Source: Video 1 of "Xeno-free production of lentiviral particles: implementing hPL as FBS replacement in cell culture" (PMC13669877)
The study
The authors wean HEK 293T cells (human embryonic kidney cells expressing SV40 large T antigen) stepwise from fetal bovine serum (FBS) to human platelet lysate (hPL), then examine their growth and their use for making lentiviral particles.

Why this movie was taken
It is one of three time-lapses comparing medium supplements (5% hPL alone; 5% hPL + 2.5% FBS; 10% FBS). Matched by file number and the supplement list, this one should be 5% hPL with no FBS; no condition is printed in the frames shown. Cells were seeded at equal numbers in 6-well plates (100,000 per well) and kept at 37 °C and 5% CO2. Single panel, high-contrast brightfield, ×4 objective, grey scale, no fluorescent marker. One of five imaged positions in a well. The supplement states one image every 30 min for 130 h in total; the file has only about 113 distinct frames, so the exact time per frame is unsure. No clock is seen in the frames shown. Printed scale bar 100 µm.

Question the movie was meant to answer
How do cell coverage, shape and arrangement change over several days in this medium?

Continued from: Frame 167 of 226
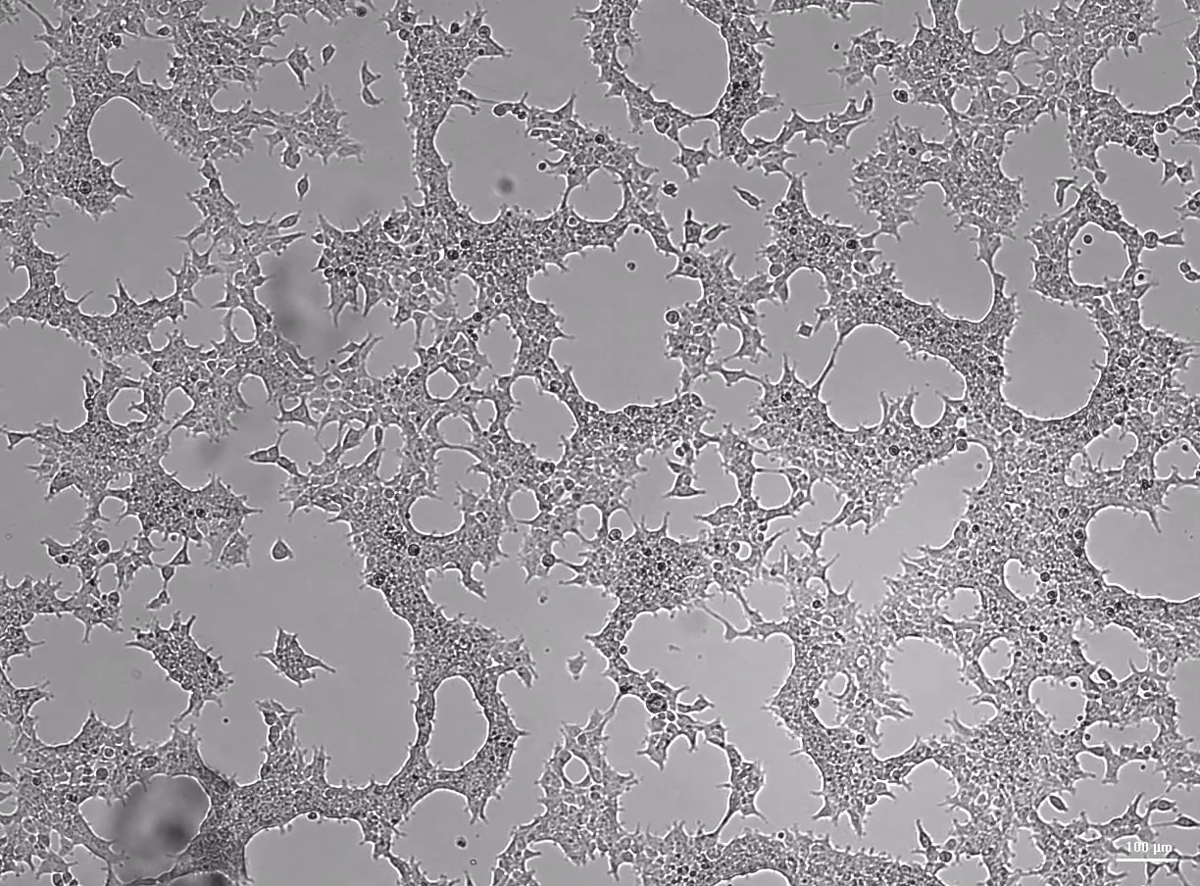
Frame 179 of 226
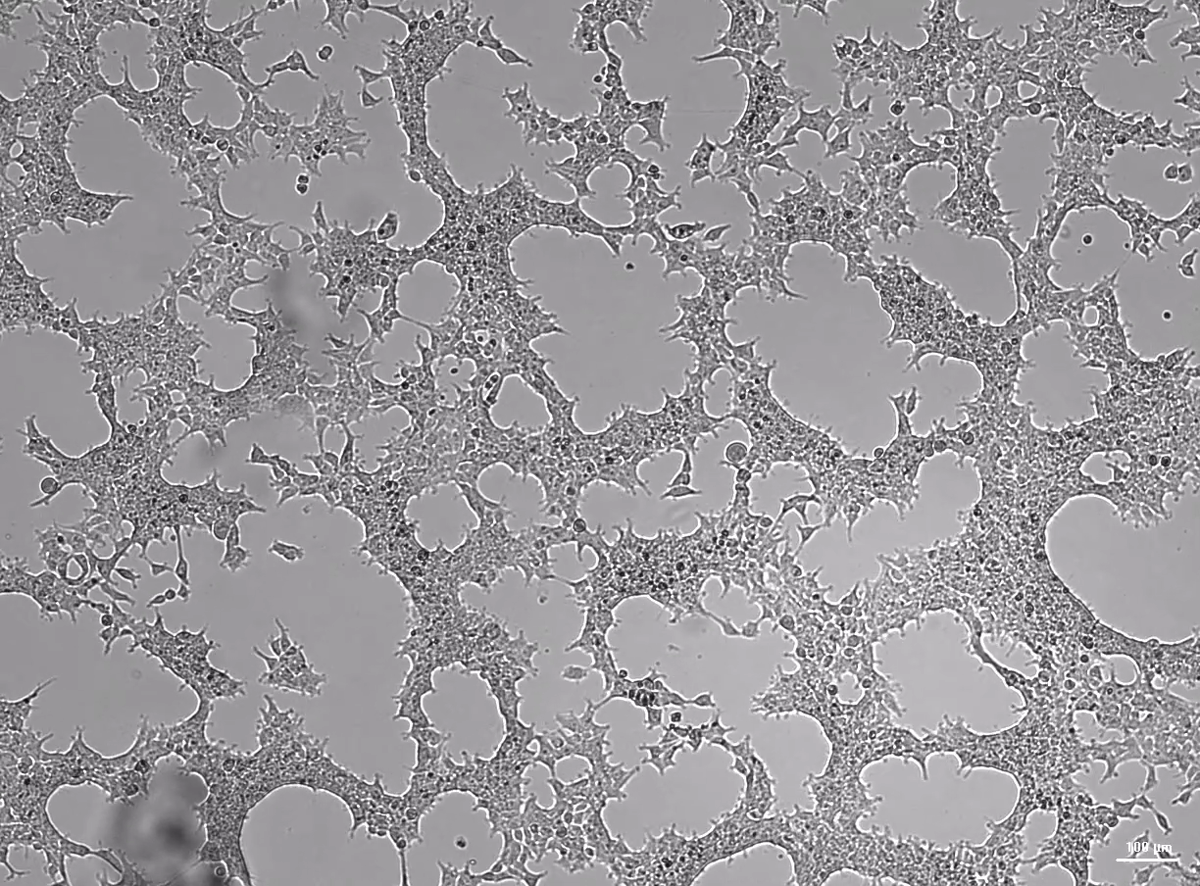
The HEK 293T network is trading many small holes for fewer large ones, as thin strands fail while neighbouring sheets refill. In the lower-right sheet, cells close the shrinking first hole about midway and fill much of the perforated area further right. Beside it, a gap widens toward a smaller one, drawing the tissue between them into a strand a few cells thick that still holds at the end. Beneath the dense band, a cellular thread crossing the bare area snaps past midway, and the gaps merge. The curved strands around the upper-centre hole also part by the end.

Actomyosin tension probably concentrates on the few junctions in each narrow bridge, so bridges break while broader areas can spread and crowd closed. Near the lower-right corner, a spindle-shaped cell rounds up and then becomes a doublet, good evidence that division continues. Coverage nevertheless changes little, so contraction still offsets growth.

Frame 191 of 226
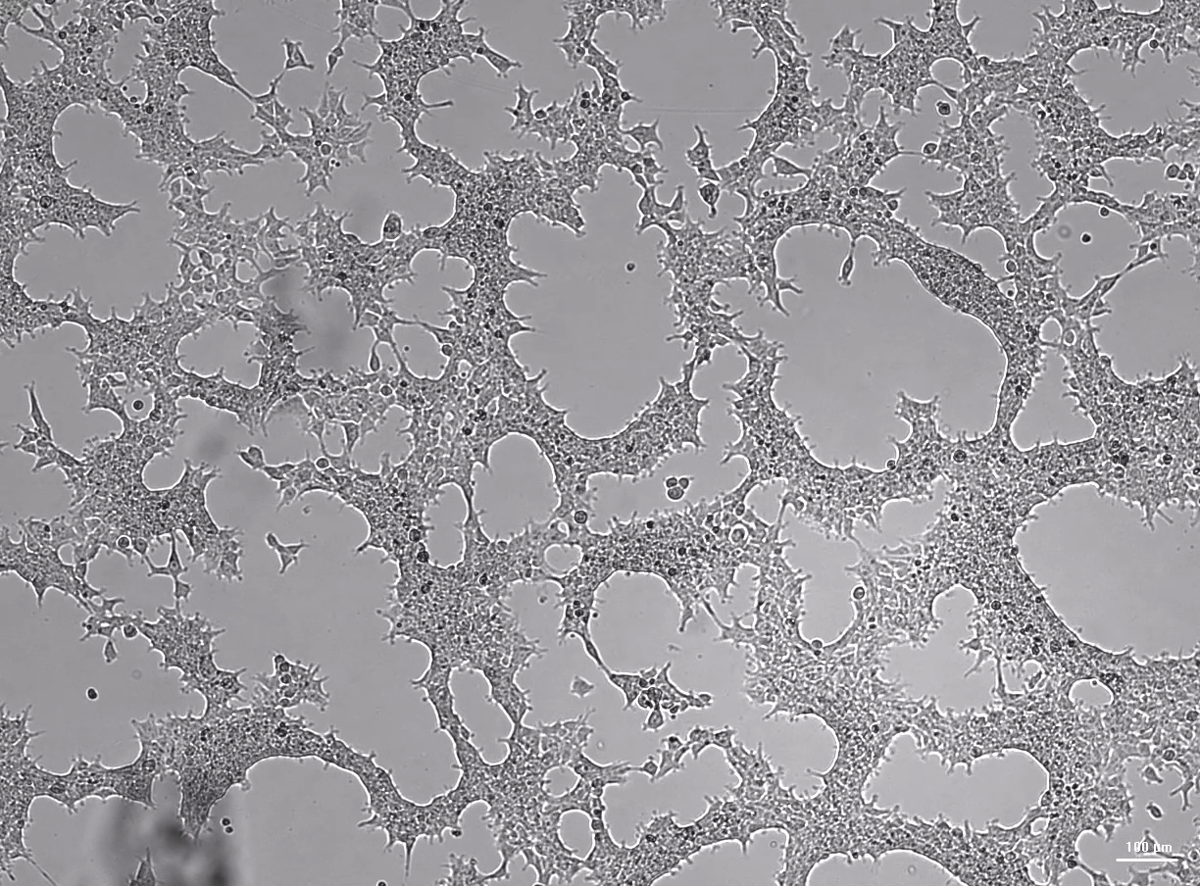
The HEK 293T network is pulling some regions taut while the lower-right sheet spreads into others, and the spreading no longer quite keeps up. The dense diagonal band above that sheet steadily compacts into a smooth, lens-shaped cord, and the vertical strand below it thins. The large gap beneath loses its lobes, rounding fastest from midway, while its neighbour becomes triangular. This fits a tense network held at a few junctions, with actomyosin shortening the free edges; the cord's dark texture suggests cells are piling up.

The sheet's looser cells meanwhile push a ragged, spiky front into the bay below, splitting off part of it, and close the small hole toward the right. The thin strand I said still held is no longer distinct early on; the gap it crossed then partly refills.

In a bare gap near the centre, a small spread group ends as three round cells, through division or loss of grip. Proliferation probably continues, but total coverage does not rise; it slips slightly, to about 62% of the field.

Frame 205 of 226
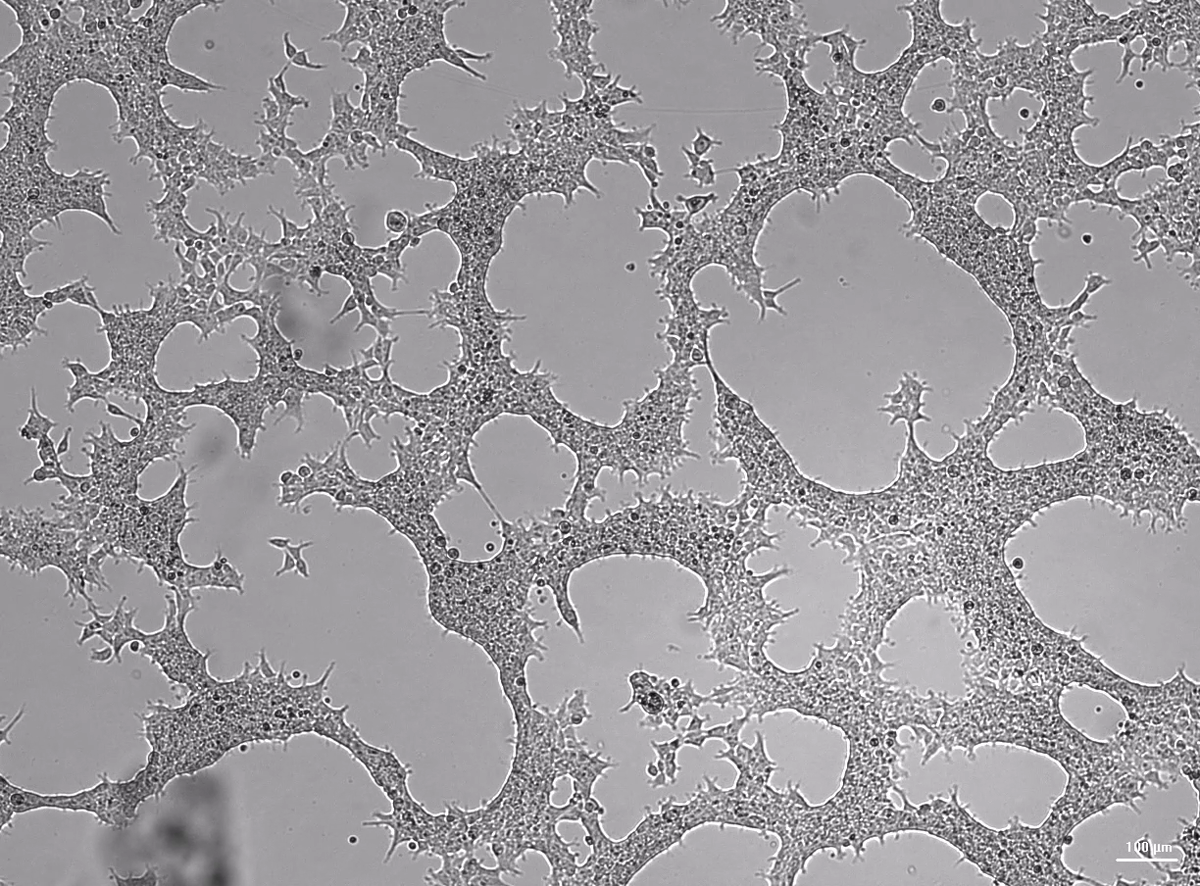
The HEK 293T network is simplifying into fewer, thicker strands around larger gaps, as cells join along their sides and slender links fail. The dense cord I described as compacting progressively fuses with the tissue to its right; the channel between them shrinks to a small oval hole. The cord stays as dark as before, so it broadens by gaining neighbours, with no sign that its own crowded cells have spread out again.

Lower down, two parallel limbs zip into one smooth column. From about midway, the tether below the central arch parts, and soon after it the thin chain to the right of the cord. The arch keeps a tapered stump and the freed island becomes compact, as expected when tension is released.

The large gap beside the cord rounds further and its peninsula narrows to a spiky head on a thin stalk, probably through actomyosin tension. Cover is now clearly falling, from about 62% to 57% of the field. The tissue that remains looks darker and finer-grained, which fits cells packing more tightly or piling up; proliferation may continue inside the strands, and some loss of cells could contribute.

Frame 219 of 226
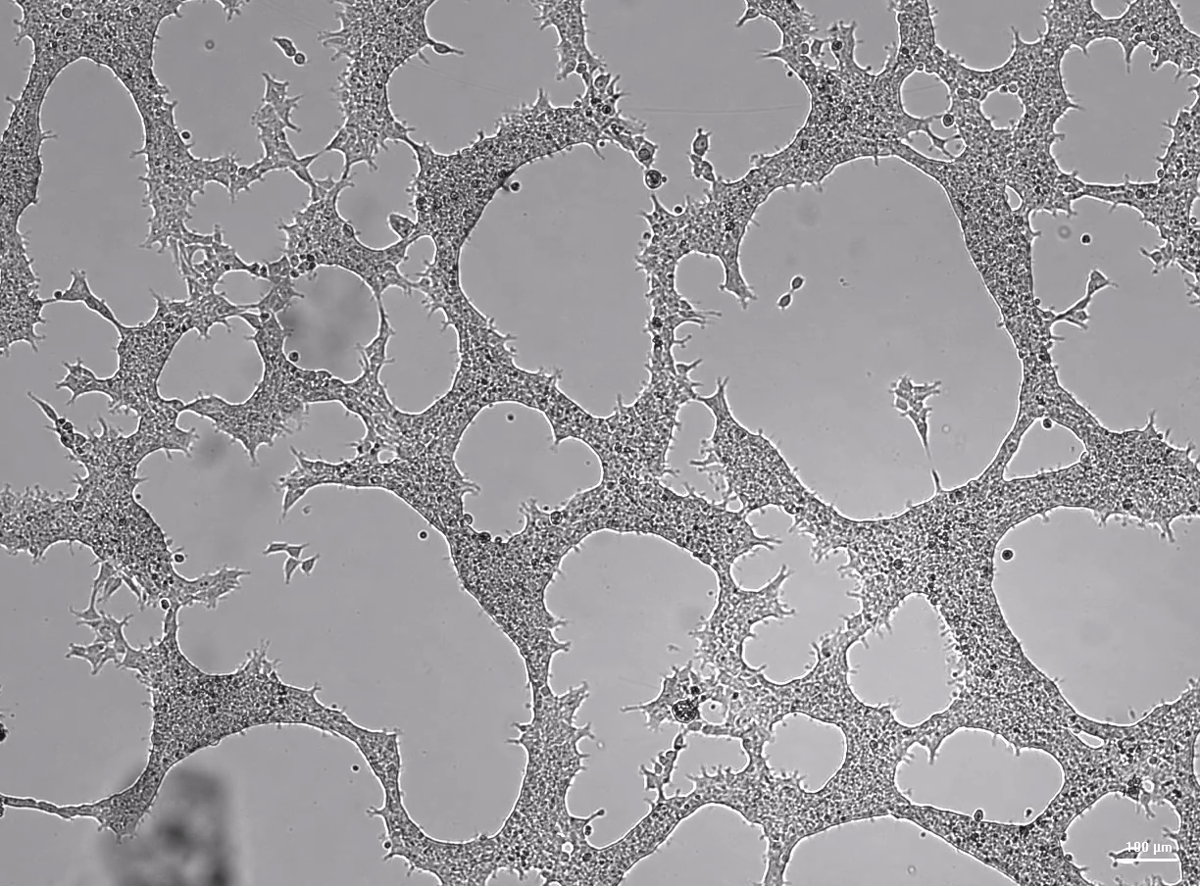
The HEK 293T network is retracting into smooth-walled strands, and its cover drops faster than before, from about 57% to 47% of the field. The spiky head in the large gap holds its place while the strand behind it retreats, so its stalk is drawn into a fine thread that appears unbroken. The head is therefore still well anchored, and contraction of the tissue behind it probably does the stretching.

The withdrawals follow one another through the whole interval. Early on, a spur in the upper left pulls back, which leaves one long, smooth bay by the end. A thread crossing the gap above the central arch snaps past midway, while cells fill that gap's lower lobe, and the arch's tapered stump is drawn in gradually. A peninsula in the large gap loses its tip shortly afterwards: the tissue behind retreats and leaves two cells standing alone on the plastic.

Small holes close instead: one at the lower right shrinks steadily to a slit, and the oval hole beside the cord nearly disappears. Crowded cells probably seal short gaps easily, while tension dominates wide ones. The strands keep getting darker and more finely textured, so much of the lost area is probably compaction, with only a few loose round bodies visible in the bare gaps.

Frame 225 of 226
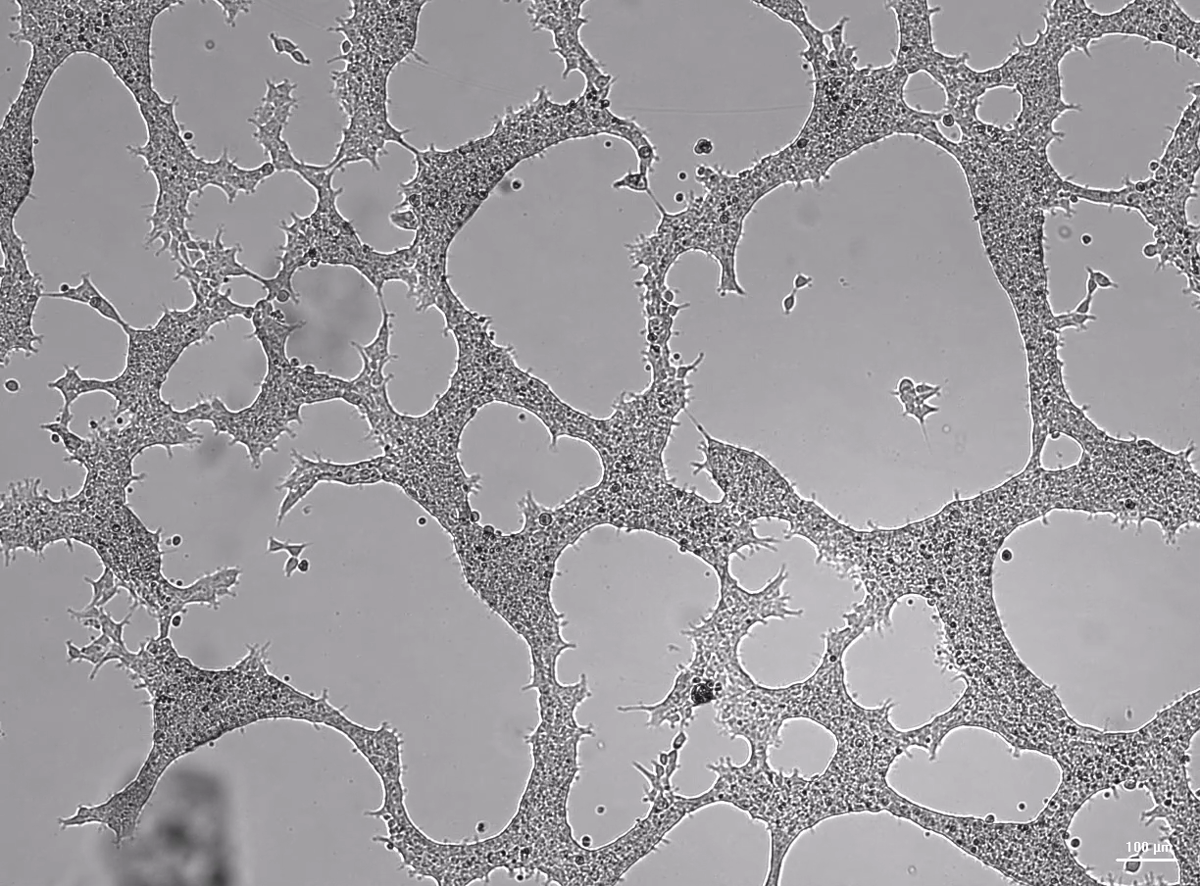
The HEK 293T network ends the movie under tension: its longest links fail while its shortest gaps close. The thread tethering the spiky head breaks early, and the head stays put and rounds into a compact group with a short tail, which supports my reading that it was independently anchored. At the lower left, the strand running to the field edge parts last, leaving a spiky stump. The limb left of the large gap loses its broad, spiky contact with the neighbouring column and is drawn to a fine thread, probably by actomyosin pulling against a few junctions.

Meanwhile, cells steadily shrink the triangular gap to a small rounded hole, and seal both the lower-right slit and the oval hole beside the cord.

A short free chain above the centre ends as a dark, round body, suggesting detachment or death, though mitosis is possible.

This medium evidently supported attachment, division and island growth, but the cells have since pulled back into thick, dark strands. They now cover only about 44% of the field, against about two-thirds at the peak, so the culture ends in net retraction, far from confluence.

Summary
HEK 293T cells balance three processes: division adds cells, integrin contacts spread them on plastic, and cell-cell adhesion with actomyosin tension probably gathers them together (HEK 293 lines express N-cadherin; PMC5936767). At first, many cells were round and solitary; they spread and polarised, and divisions were visible by frames 7–13. One interruption in recording, just before frame 35, hides much of the assembly of islands. Islands merged into a branching network by frame 111 through growth, migration and collision. Cover rose from about 24% of the field (frame 1) to 35% (frame 33), 60% (frame 111) and a peak near 67% (frames 153–161), while sheets filled some gaps and tore elsewhere. It then fell, slowly to 62% (frame 191) and faster to 44% (frame 225), as cells packed into thick strands and narrow bridges snapped.

The file has no clock. Across the interruption, cells rearranged about as much as in 15 imaging steps. Adding this to the 113 distinct images gives about 64 h at 30 min per step but about 127 h at one hour, so hourly steps fit the stated 130 h better. On that tentative scale, cover peaks at about 90–94 h, and the fastest loss is at about 110–123 h.

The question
In this medium, coverage rises, peaks and then falls without reaching confluence. Shape changes from round to angular and spiky, then to small, tightly packed cells; arrangement changes from singles to islands, a perforated sheet and smooth-edged strands. The companion movies behave differently. With 5% hPL plus 2.5% FBS, the cells form a similar open network but keep filling it, ending as a nearly closed sheet with small rounded holes. With 10% FBS, cells spread more slowly at first, form compact rounded islands and end confluent. So the late retraction goes with the absence of FBS. Fewer cells were attached and spread at the start with 10% FBS, yet that culture filled completely, so low initial cover does not explain the failure. The limits are one of five positions in one well per condition, uncertain timing, and cover that underestimates cell number when cells crowd.

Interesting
1. Hole fate depends on width. In successive windows of three imaging steps from frame 167 to 221, gaps under about 7,000 µm² (roughly 95 µm across) shrank or closed in 103 of 167 observations, 43 of them closing completely. Gaps over about 27,000 µm² never closed in 32 observations, and from frame 191 they grew in 19 of 22. Competition between protrusion and rim tension, as in tissue dewetting, could explain this. The pattern is fairly firm, the mechanism untested. Track hole area against starting size, with blebbistatin or different fibronectin coatings.

2. Late loss of cover looks mainly like compaction. As cover falls, strands become darker and finer-grained, and only a few loose round bodies appear in the gaps. Death, detachment or movement out of view could still contribute. Early clusters reopened after tightening (39–67), but the late strands show no such recovery. Nuclear counts, viability staining and confocal thickness would distinguish these.

3. Why a little FBS prevents retraction is open. Weaker anchorage is one possibility: in one ELISA table, two commercial platelet lysates contained less fibronectin and more TGF-β1 than human serum (PMC5289502). Undepleted platelet lysate can also form a fibrin gel (PMC4641400), which cells might contract. Neither is visible here. Detached groups can stay anchored, since the spiky head held its place after its thread broke (219–225), so some plastic still supports adhesion. Adding fibronectin, fibrinogen-depleted lysate or a TGF-β inhibitor, with traction microscopy, would separate these.

